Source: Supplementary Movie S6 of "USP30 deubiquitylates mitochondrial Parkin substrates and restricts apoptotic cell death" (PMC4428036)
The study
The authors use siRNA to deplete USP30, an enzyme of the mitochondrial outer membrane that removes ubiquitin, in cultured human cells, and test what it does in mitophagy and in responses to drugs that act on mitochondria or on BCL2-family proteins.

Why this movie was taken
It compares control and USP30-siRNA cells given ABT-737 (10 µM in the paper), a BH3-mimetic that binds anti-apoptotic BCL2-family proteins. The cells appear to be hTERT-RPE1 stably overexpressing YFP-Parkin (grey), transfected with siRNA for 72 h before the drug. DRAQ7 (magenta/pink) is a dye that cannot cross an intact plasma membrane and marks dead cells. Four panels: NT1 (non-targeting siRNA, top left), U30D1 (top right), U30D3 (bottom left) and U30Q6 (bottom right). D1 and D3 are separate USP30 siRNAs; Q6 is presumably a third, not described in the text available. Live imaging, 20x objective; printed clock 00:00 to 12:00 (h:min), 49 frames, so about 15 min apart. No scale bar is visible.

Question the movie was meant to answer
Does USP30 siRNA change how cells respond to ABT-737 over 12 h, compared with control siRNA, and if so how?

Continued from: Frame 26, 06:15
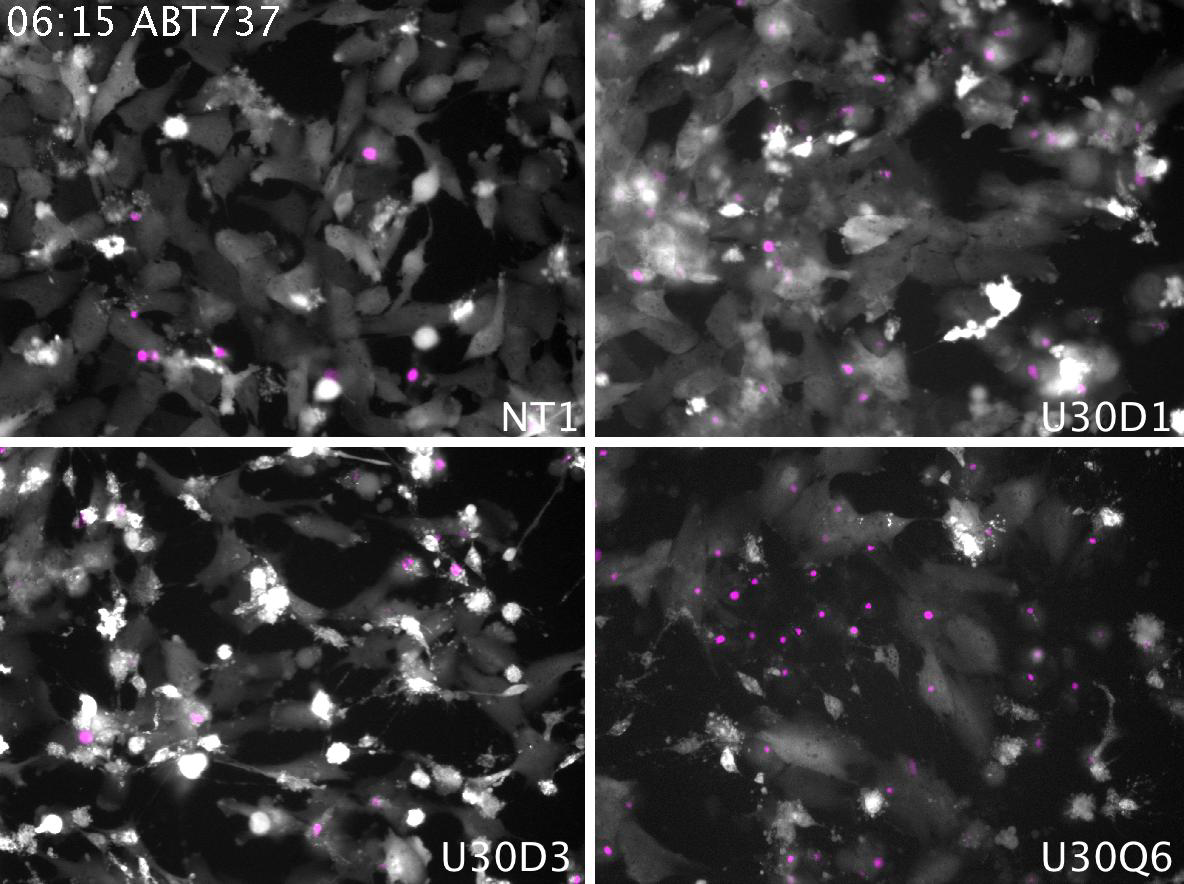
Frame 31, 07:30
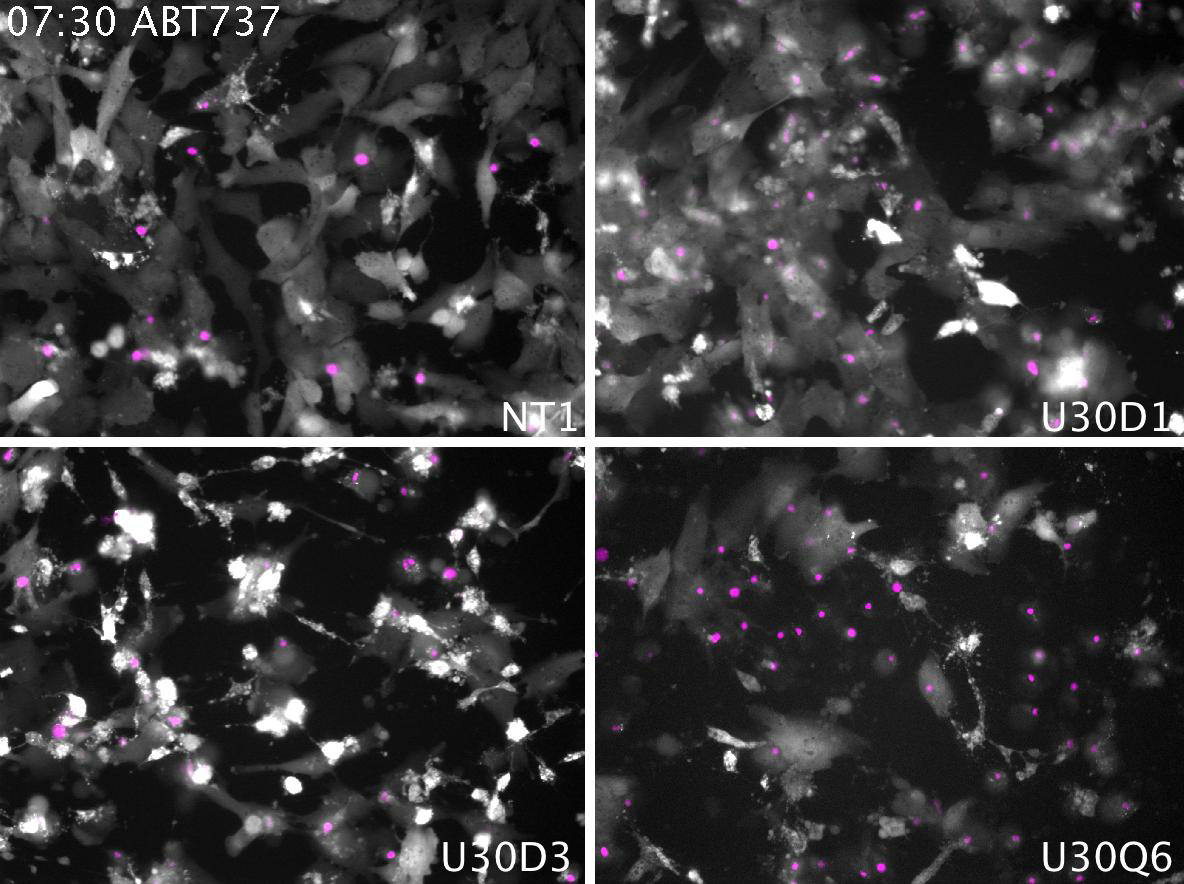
The USP30-depleted cells that had resisted ABT-737 longest are now giving way. In U30Q6, broad cells in the middle of the field contract between 06:15 and 06:45, then break into long chains of fragments by 07:00, and only a few broad cells remain. Resistance there was therefore mostly delay, probably until remaining BCL2-family restraint, perhaps MCL-1, was exhausted. In U30D3, the spread cell above the central cluster collapses by 06:30, leaving beaded strands, and others follow, stripping away much of the remaining monolayer. A dim rounded remnant there gains a DRAQ7 spot around 06:45, fitting leakage of YFP-Parkin with rupture.

In U30D1, the blebbed bright cell smooths into a compact body by 06:30, then elongates, while the beaded remnant beside it stays separate. Two more cells nearby bleb by 07:00. These bodies exclude DRAQ7, although dye-positive bodies elsewhere in the field rise from about 20 to 29.

NT1 also loses cells, but two tightly rounded ones beside its gap each split into a pair by 07:00, so division continues under the drug. Cells still cover about 70% of the NT1 field against about 50% in U30D3, from about 90% in both at the start, which strengthens the case for sensitisation.

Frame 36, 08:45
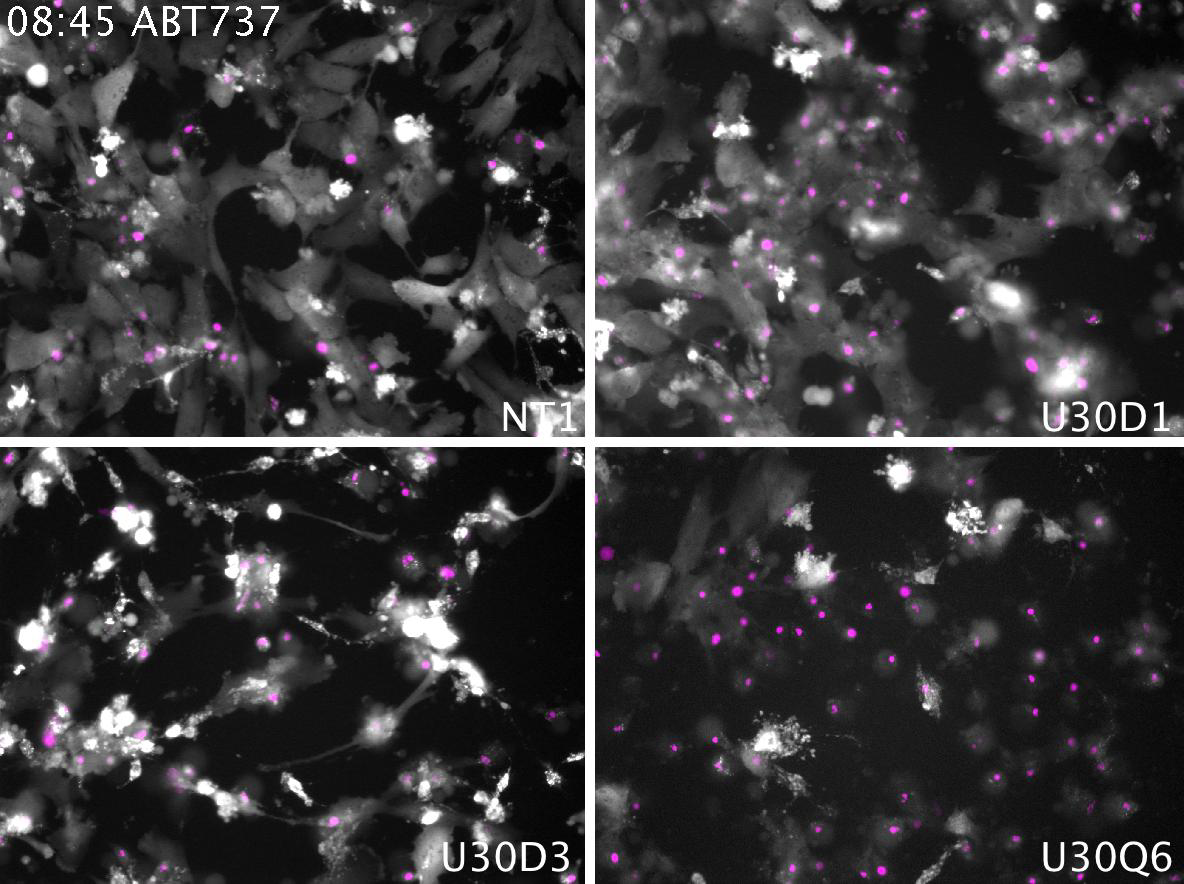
The last broad cells in the middle of the U30Q6 field are now committing to apoptosis. One is spread at 07:45, compact by 08:00 and a spray of blebs by 08:45; a second contracts by 08:30 and then blebs. Each collapse takes well under an hour after more than seven hours of resistance, so the variable step is probably reaching the BAX/BAK threshold, not executing death. Both still mostly exclude DRAQ7.

Rupture is now spreading through U30D1, where DRAQ7-positive bodies nearly double, from about 29 to 52, among cell clumps; its compact bright bodies blur without dye, perhaps by lifting off the substrate, and new cells there bleb. In U30D3, a compact blebbed mass below the central cluster dims by 08:00, and DRAQ7 appears there by 08:15, fitting YFP-Parkin leakage; the central cluster also gains dye-positive spots.

NT1 ruptures are rising too: DRAQ7-positive bodies double from about 12 to 26 and more blebbed clusters form. Yet its cell cover holds at about 70% of the field, and a cell rounded by 08:15 splits into a pair at 08:45, so much of this dye entry probably reports earlier collapses. The difference in timing still favours sensitisation.

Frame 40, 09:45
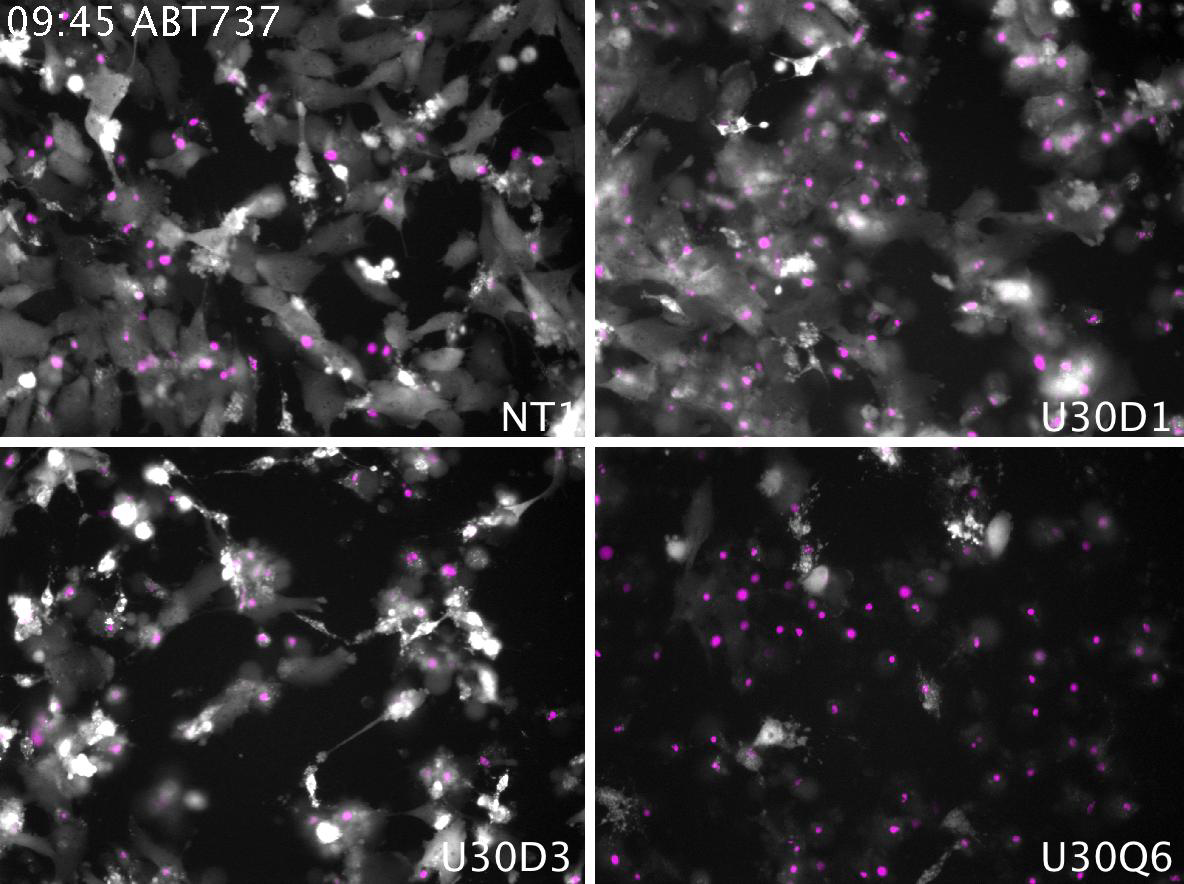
The control is still losing cells that had stayed spread for nine hours. In NT1, a bright elongated cell is still flat at 08:45, a compact blebbed body by 09:00 and lobed by 09:15. The arched cell bordering the central gap pulls in from 09:15, and by 09:45 a bright, blebbed mass carrying one smooth lobe lies beside it, with a second blebbed cluster below. Both exclude DRAQ7. Which neighbours formed them is unclear, and the smooth lobe could be a surviving cell under another's debris. Older NT1 casualties keep rupturing, with dye-positive bodies rising from about 26 to 39, yet its cell cover hardly changes.

Rupture runs further in U30D1, where DRAQ7-positive bodies reach about 70, the most of any field. Two blebbed U30D1 cells become compact and spiky, probably as blebbing subsides.

U30Q6 is running out of cells to kill. Its recent blebbed masses shrink or fade by 09:15 to 09:30 with little new DRAQ7 at their sites, so dispersal or detachment is likelier than leakage alone. Dye-positive counts there will therefore underestimate cumulative death.

In U30D3, a cell with a long process contracts, leaving a thin strand with a beaded tip. NT1 keeps the most intact monolayer, but its delayed losses favour a shift in timing over protection.

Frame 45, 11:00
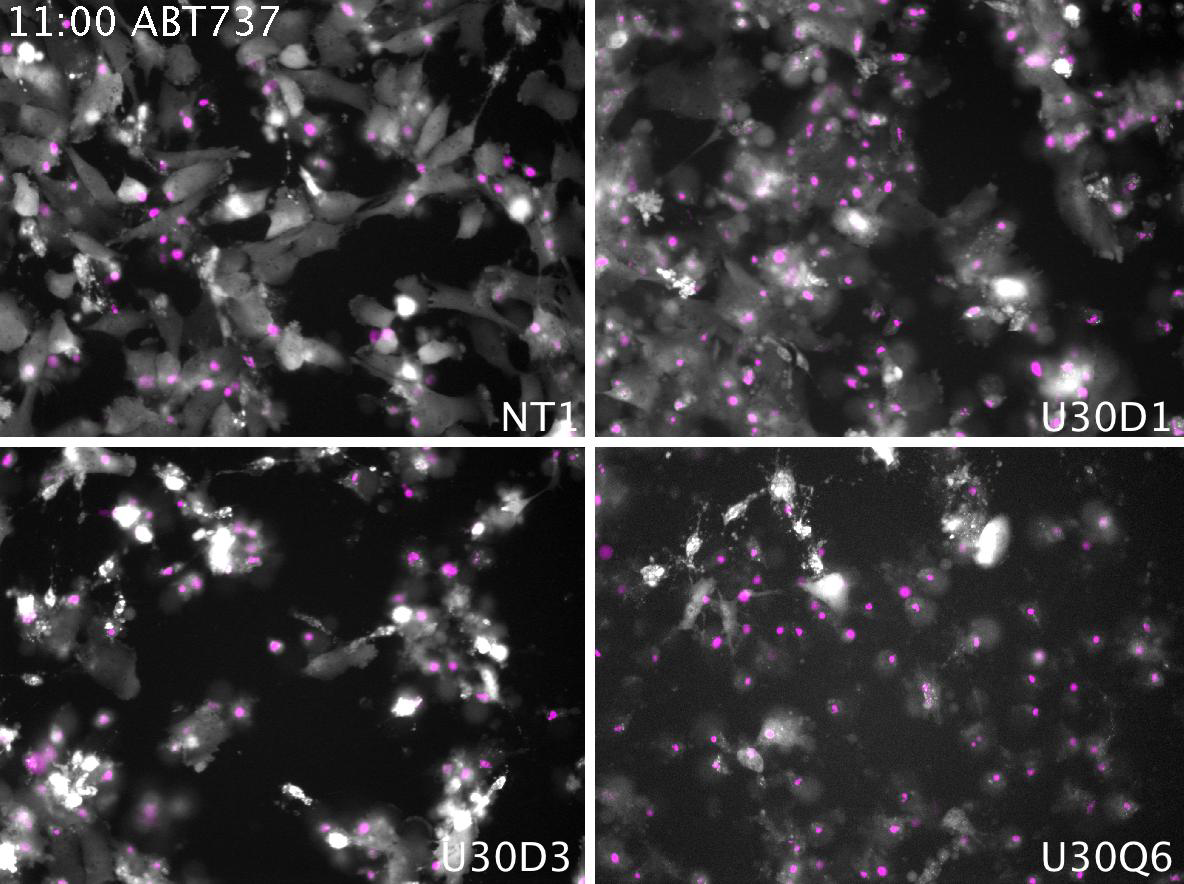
Apoptosis is finishing off the remaining cells in the depleted fields, while NT1 keeps losing cells one at a time. In U30Q6, an elongated cell contracts by 10:00 and is a chain of fragments by 10:15; a broad cell near it rounds by 10:30 and blebs by 10:45, as a last dim, broad cell shrinks into ragged strands. The fragments mostly exclude DRAQ7, and their extra brightness is partly display rescaling. In U30D3, the thin strand is gone by 10:00, leaving its beaded tip stranded, which fits adhesions outlasting the failing process. The upper cluster rounds into a compact mass with several DRAQ7 spots, so rupture follows contraction there too. U30D1 cells show fresh blebbing and its dye-positive bodies rise from about 70 to 87, but one broad cell beside the large gap stays spread.

In NT1, new blebbed clusters form near the left edge. Beside the central gap, the bright blebbed material compacts at 10:00, but the smooth lobe carrying it never blebs and flattens into an angular cell by 11:00, next to a second spread cell. The lobe was therefore probably a living cell bearing, or engulfing, a dead neighbour's debris; recovery of a blebbing cell is less likely but possible.

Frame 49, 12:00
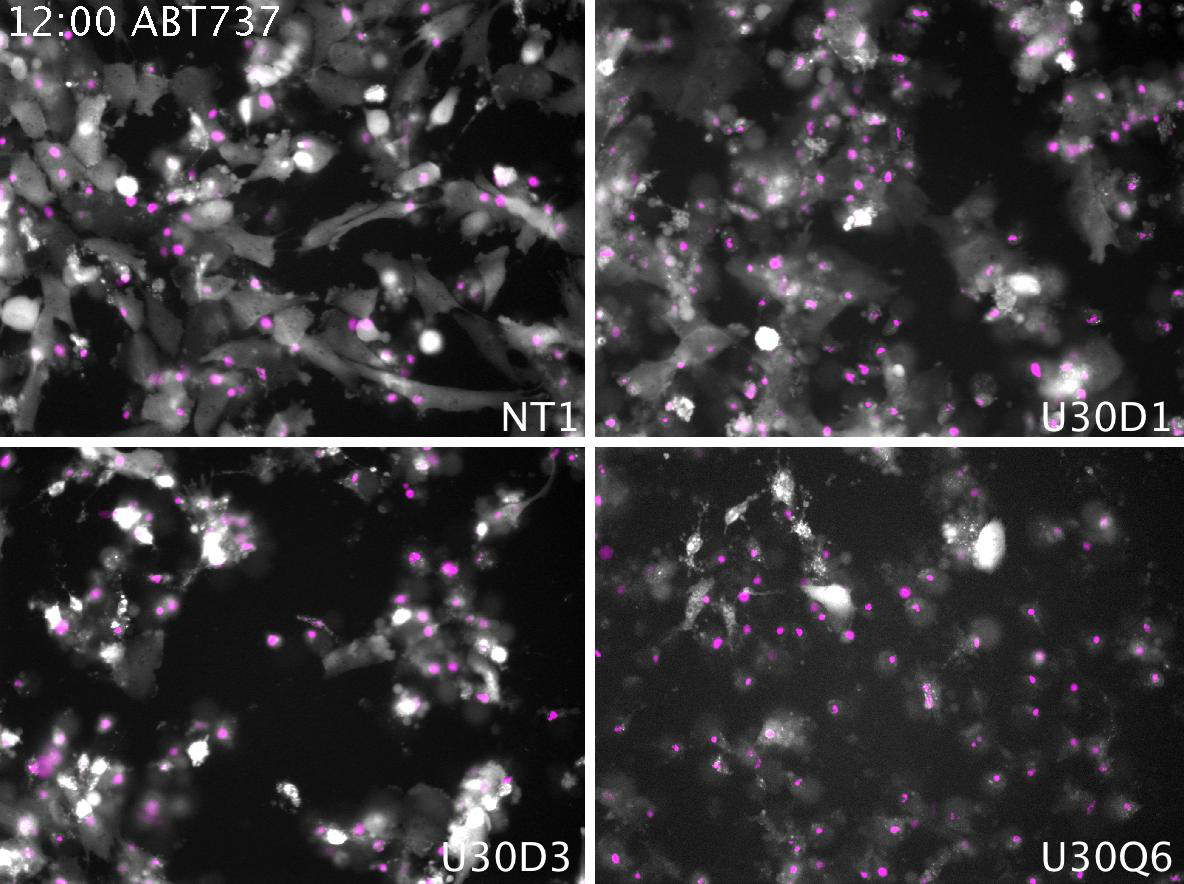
Twelve hours into ABT-737, the populations remain separated by how far apoptosis has run. NT1 still holds many spread cells, covering about 70% of its field against about 40% in U30D3, although a fan of blebs forms near its upper edge by 12:00. At least one of the smooth cells beside its central gap stays spread, as expected of a living cell. Another cell near that gap is tightly round by 11:30 and still dye-free at 12:00, so it could be dividing or dying.

In U30D3, an isolated broad cell collapses between 11:30 and 11:45, again abruptly after long resistance, while the lower cluster swells into large blebs. In U30D1 a cell is a spiky, blebbed cluster at 11:45, and a bright, round, scalloped body lies near that site at 12:00; the broad cell beside the gap persists. U30Q6 hardly changes, probably because few intact cells remain. DRAQ7-positive bodies now number roughly 90 in U30D1 and 55 to 65 in the other three, NT1 included, so the dye no longer ranks the fields.

Three USP30 siRNAs with earlier or more extensive death favour sensitisation, probably a lowered BAX/BAK threshold. Without drug-free USP30-depleted cells here, however, the movie cannot separate sensitisation from toxicity of the knockdown itself, and unequal densities remain a caveat.

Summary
Anti-apoptotic BCL2-family proteins restrain BAX and BAK at the mitochondrial outer membrane. ABT-737 removes part of this restraint, and cells whose remaining reserve (perhaps MCL-1) is too small probably permeabilise that membrane and activate caspases. The movie shows only the consequences. At 00:00 all four populations are mostly spread and exclude DRAQ7. U30Q6 cells collapse into blebs from 01:00 to 01:15, and by 02:00 some cells die in every field, NT1 included. Individual collapse usually takes under an hour, but its onset varies over the whole 12 h. DRAQ7 enters later, from about 02:45 to 03:15 in U30Q6 and 03:30 to 04:00 elsewhere, sometimes as YFP-Parkin disappears, which fits secondary necrosis. By 08:45 U30D3 and U30Q6 have lost most spread cells and U30D1 is strongly depleted. In U30D3, cell cover falls from about 90% of the field to 50% at 07:30 and 40% at 12:00. NT1 falls to about 70% by 07:30 and then holds, although its dye-positive bodies climb from about 12 to 61; cells there still divide at 07:00 and 08:45.

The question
Partly answered. All three USP30-siRNA populations lose spread cells earlier or more extensively than NT1, favouring sensitisation to ABT-737. The clearest frames are 02:00 (early U30Q6 collapse), 05:30 and 08:45 (depleted fields gapped, NT1 more intact) and 12:00 (many spread NT1 cells, few in U30D3 or U30Q6, a reduced number in U30D1). Dye timing agrees: at 05:30 about 2 bodies in NT1 against 17, 11 and 25 in U30D1, U30D3 and U30Q6, and at 07:30 about 12 against 29, 20 and 42. By 12:00 this separation is mostly lost (about 61 against 90, 55 and 66), so early counts are more telling. NT1 also dies, so USP30 loss probably shifts timing or threshold. Companion Movies S5 (ABT-737) and S4 (ABT-263) repeat the contrast for D1 and D3: about 60 dye-positive bodies in each against 26 in NT1 at 12 h in S5, and about 60 and 30 against none in S4. MCF7 cells (S8) look similar, whereas many U2-OS control cells (S7) also round up by 03:00, so the margin depends on cell type. One field per siRNA per movie, unequal starting densities, no drug-free depleted cells in the companion movies checked and no readout of knockdown or BAX/BAK leave toxicity and off-target effects open.

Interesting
First, shape collapse precedes DRAQ7 entry by up to about two hours, and some remnants disperse without clear dye uptake. Dye counts may therefore understate early and cumulative death. I am confident of the delay, less of its length. Tracking single cells with a caspase-3 reporter, DRAQ7 and a caspase inhibitor would test it.

Second, neighbours under the same drug collapse hours apart, yet each does so abruptly. This suggests variable time to threshold and fast execution. At least one NT1 daughter blebs about an hour after its division, while other cells divide seven or more hours into the drug, so cycle position alone probably does not set the time. I am fairly confident of the pattern; MCL-1 as its cause is a guess. Imaging cytochrome c release alongside tagged MCL-1, or adding an MCL-1 inhibitor, would test it.

Third, dying U30Q6 cells often scatter into long fragment chains, whereas many U30D1 and U30D3 cells form compact clumps, though some U30D3 cells also leave beaded strands. Sparse, broad cells may fragment along persisting adhesions, or the siRNA may matter. Confidence is low. Matching density, adding siRNA-resistant USP30 and inhibiting ROCK1 would distinguish these.

